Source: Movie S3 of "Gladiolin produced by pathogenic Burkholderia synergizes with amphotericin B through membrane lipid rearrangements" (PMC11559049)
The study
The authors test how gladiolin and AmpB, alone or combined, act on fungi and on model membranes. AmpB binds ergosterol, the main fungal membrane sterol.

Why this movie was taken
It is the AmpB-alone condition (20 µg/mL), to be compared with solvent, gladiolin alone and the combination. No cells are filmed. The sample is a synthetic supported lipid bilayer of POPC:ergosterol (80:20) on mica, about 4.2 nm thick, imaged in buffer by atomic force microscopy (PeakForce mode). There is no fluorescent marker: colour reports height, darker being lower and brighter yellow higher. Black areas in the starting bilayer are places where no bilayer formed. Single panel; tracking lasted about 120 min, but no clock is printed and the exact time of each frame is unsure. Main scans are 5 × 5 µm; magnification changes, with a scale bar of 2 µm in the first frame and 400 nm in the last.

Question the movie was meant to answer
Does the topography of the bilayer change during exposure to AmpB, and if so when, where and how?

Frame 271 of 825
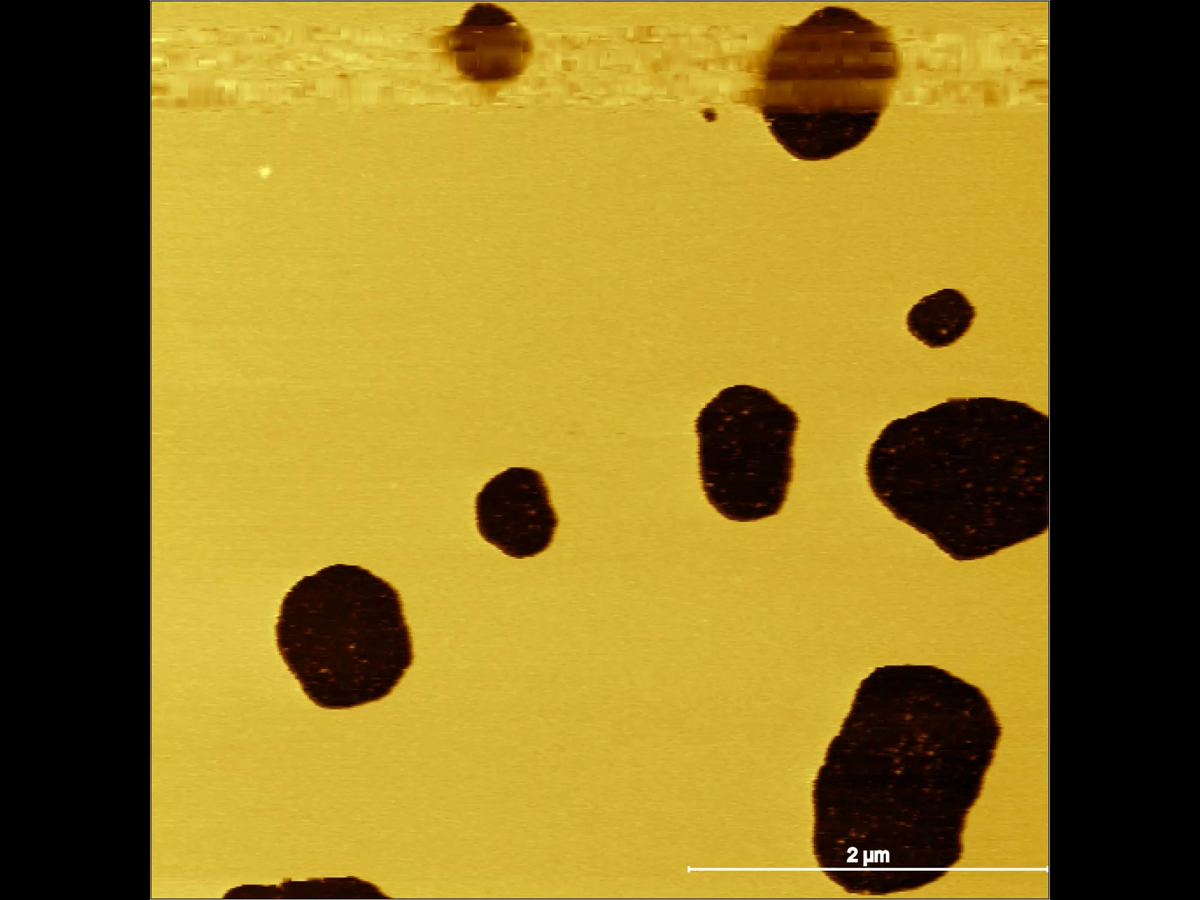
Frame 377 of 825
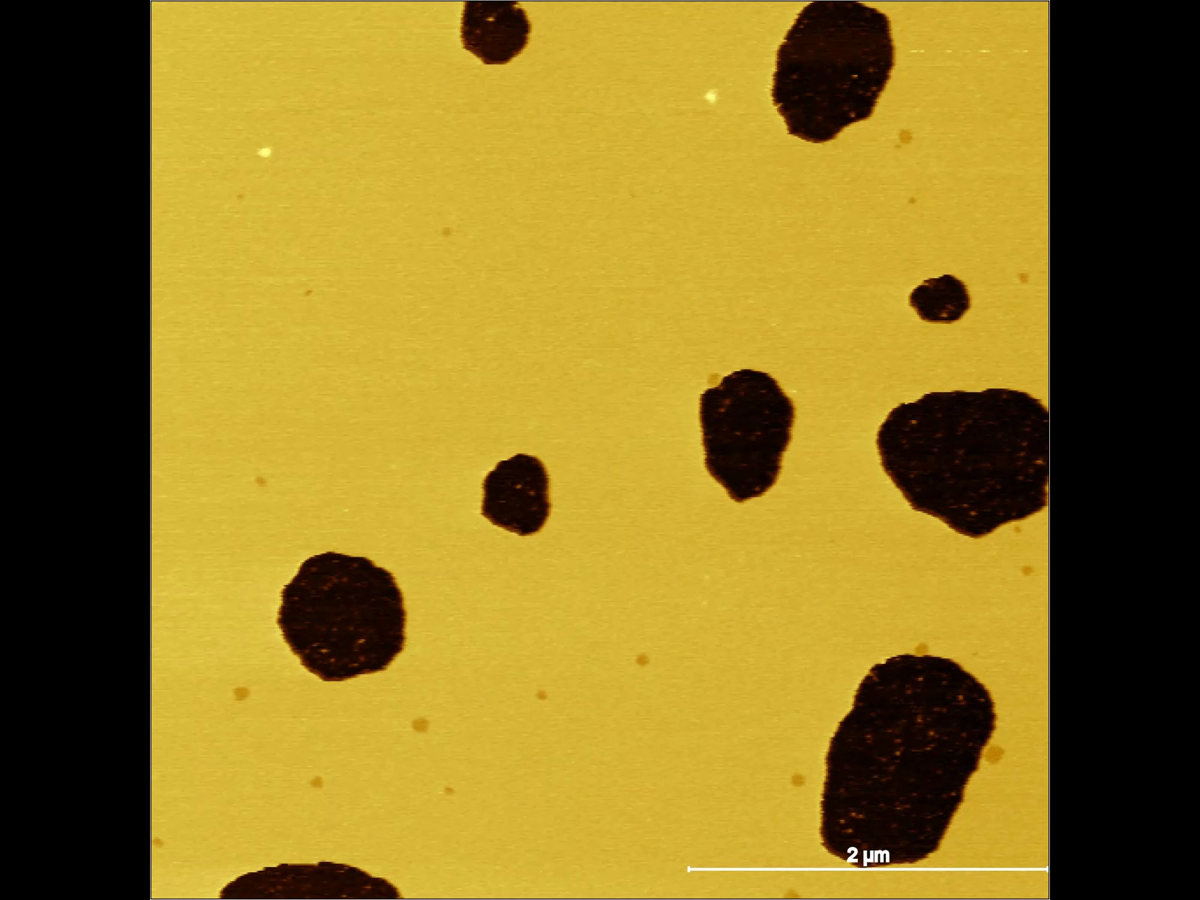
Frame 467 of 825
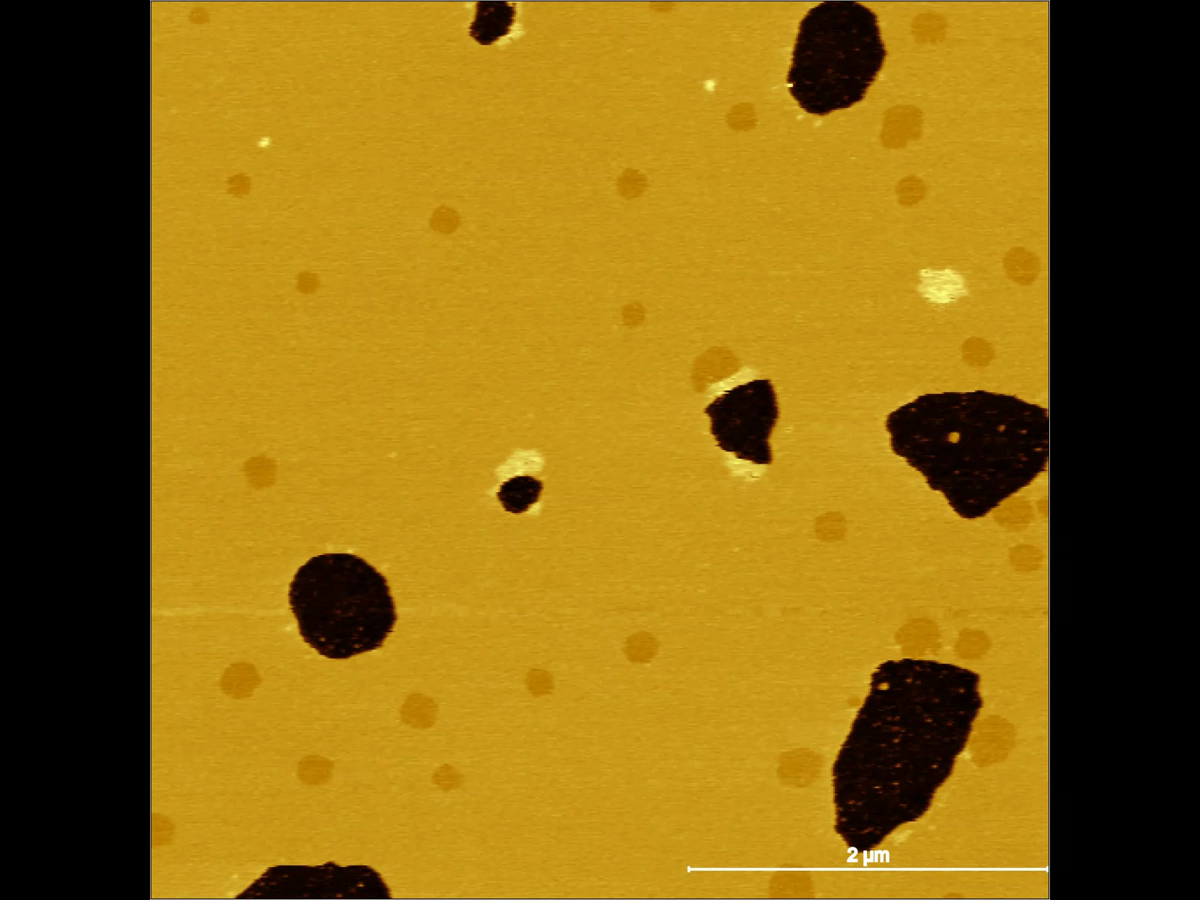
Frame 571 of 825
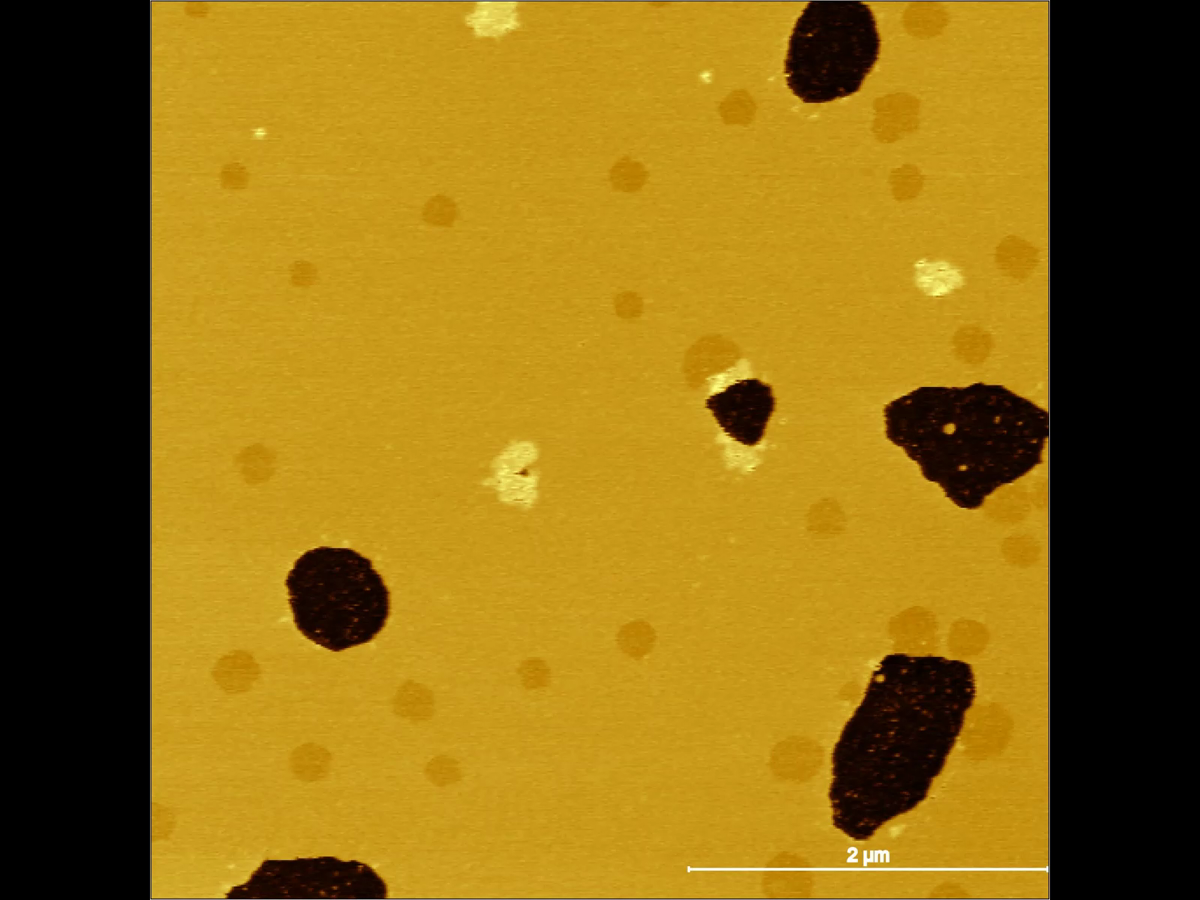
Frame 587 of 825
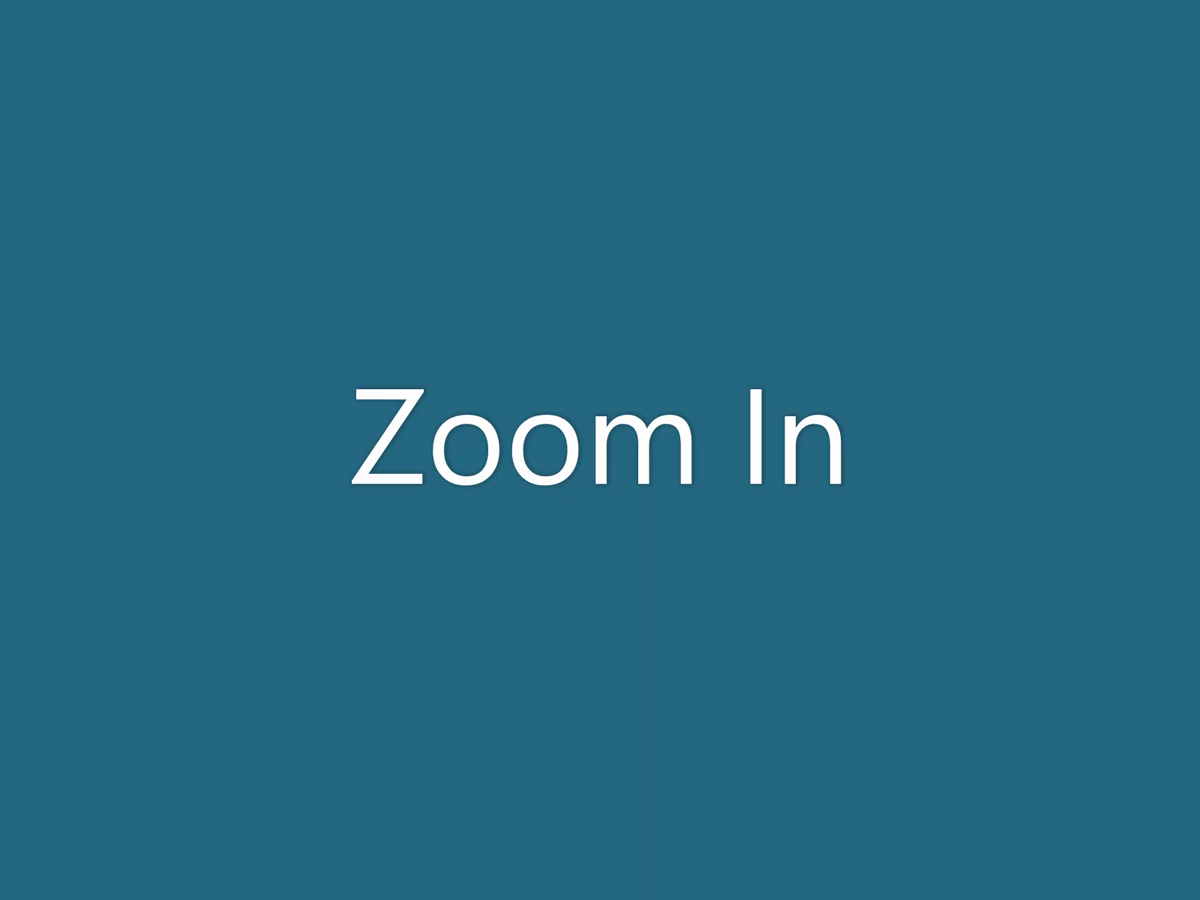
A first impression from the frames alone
Long silent period, a short burst of shallow-domain nucleation, then near-constant widening. Seen: no shallow domain until about frame 361, about 18 by frame 377, about ten more soon after, then almost none. Earlier measurements gave a median diameter rising from about 65 to 215 nm at 15-20 nm per scan, with no plateau before the held last scan. Known: diffusion-fed growth from a finite pool normally slows, and nucleation needs supersaturation. Inference: bound AmpB (or ergosterol loss) probably passes a threshold; early nuclei then suppress further ones, while the boundary step or a steady supply from buffer sets the pace. The late start is not what simple proportional binding would give, though slow mixing of the drug could also delay it.

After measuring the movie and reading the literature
Drug-treated membrane waits, then pits nearly all at once
In one movie, a fungal-like membrane under amphotericin B showed no detectable pits for about 70 minutes, then about 29 of some 32 shallow pits appeared within roughly four scans and kept widening with only mild slowing, while the bare holes in the membrane began to close faster.

Untested first: why the membrane waits. One AmpB-alone movie, without dose series or flow delivery, cannot tell a membrane threshold from late drug arrival.

Amphotericin B binds such membranes within minutes on flow sensors, yet this supported bilayer shows no pits for about fifteen scans, roughly 70 min. I stacked the places where pits would later lie. At scans 9-15 they look like random places; at scan 16 a faint depression appears, below all 200 random stacks; at scan 17 a strong one. Scan 8 gave a slight isolated excess that I cannot explain, and pits of one or two raw lines would be missed. Detected pits then rise from 2 to 20 to 29 between scans 16 and 19 and end near 32. Part of the apparent second wave is scan order: at scan 17 the upper half was imaged early.

The steady widening needs correcting. Increments alternate between large and small, in opposite order at top and bottom, as expected when an AFM scans down and then up; local times remove most of this. Pits widen by 18-19 nm per scan, slowing from about 20 to 15, with negative curvature in 17 of 18 tracks. A straight line still fits 16 of 18 better over all scans, and synthetic discs show the method can tell linear from square-root growth. So 'near-constant' is fair, with mild slowing; the movie ends before any plateau. With gladiolin, 14 isolated pits do stop near 220 nm.

There is a second clock. In 4 of 4 measurable gaps, slow shrinkage turns several times faster at scans 13-16, and a tiny gap is plugged at scan 14. The match is loose: the smallest gap turns earlier, and total gap area had already fallen 6%. Gaps also shrink without AmpB, so only the kink is informative. It gives little support to steady visible uptake building up to a threshold.

I slightly favour a cooperative transition, because the combination movie responds early with half the AmpB; late arrival of aggregated drug would also start both clocks together. Suppression of later pits by early ones is untested; limited weak sites would look the same.

The paper already states the 60 min wait and the growth in size and number and shows pits only at 80 min. New here are counts, growth rates and the gap kink. Neutron work on POPC membranes reports ergosterol extraction with disputed thickness change, so pits as extraction thinning remains inference. This is a modest extension of a reported delay.

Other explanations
1. Late delivery of poorly soluble, aggregated AmpB in a still droplet, ~35%. For: pits, gap kinks and small-gap plugging all start within scans 13-16. Against: S4 responds early with half the AmpB, and S2 gaps shrink from the first scans. Neither is AmpB alone.
2. Pits present more than two scans earlier but too small to see, ~10%. For: linear back-extrapolation gives t0 ~13.8 scans and predicts ~30 nm pits at scan 15; the isolated scan 8 stack score. Against: stacked sites blank at scans 9-15, though pits of 1-2 raw lines could be lost.
3. Tip-induced pits, ~5%. Against: sampled DMSO and gladiolin scans show no pit growth.
4. Irregular scan times making the growth look linear, ~5%. Drift is smooth and pairwise, and a constant-interval up/down model removes the sawtooth. True times were not available.

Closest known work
Nearest: PMC11559049 (opened), the source: same delay and growing pits in words and stills. Left as new: counts per scan, near-fixed number after scan 19, growth with mild slowing, and the gap kink, all from one movie.
PMC7762259 (opened, passages): neutron reflectometry of AmB on POPC/ergosterol bilayers; insertion and ergosterol extraction after 30 min at a far higher nominal dose, sample-averaged, no lag or domains. Its abstract says extraction is accompanied by thinning, while its conclusion says POPC-based membranes do not change thickness significantly.
PMC5589915 (opened, passages): amphidinol 3 by AFM, thicker wrinkled phase with ~10 nm pores, like the late raised patches; another compound, no nucleation time course in the passages read.
PMC12464136 (opened, passages): nystatin on POPC/ergosterol giant vesicles; delay before rupture, explained by water influx; a different event.
Title and abstract opening only: PMC11089563, PMC5020354, PMC4705489, PMC10672887.
Six searches found no lag, burst and growth law for AmpB pits; subscription AFM work is not covered.

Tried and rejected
Fixed-threshold sizing suggested square-root growth in 17 of 18 tracks and slowing from 25.8 to 13.3 nm/scan; half-depth sizing and synthetic discs showed this was partly a threshold effect, and linear then fitted 16 of 18 better over all scans. Square-root fits in a check also put the start at 17.2-18.0, after pits are already visible, so pure square-root growth is rejected. Whole-image counts in a check were erratic for S4 and the main movie (40 blobs at scan 16) and are not used for growth. Growth rate correlates with distance to a gap (rho -0.59, p 0.010) and with x (rho 0.59, p 0.011; n = 18): confounded, not pursued. Gap shrinkage is not AmpB-specific: an S2 gap goes from 0.268 to 0.157 µm², and some DMSO gaps shrink early and then settle.

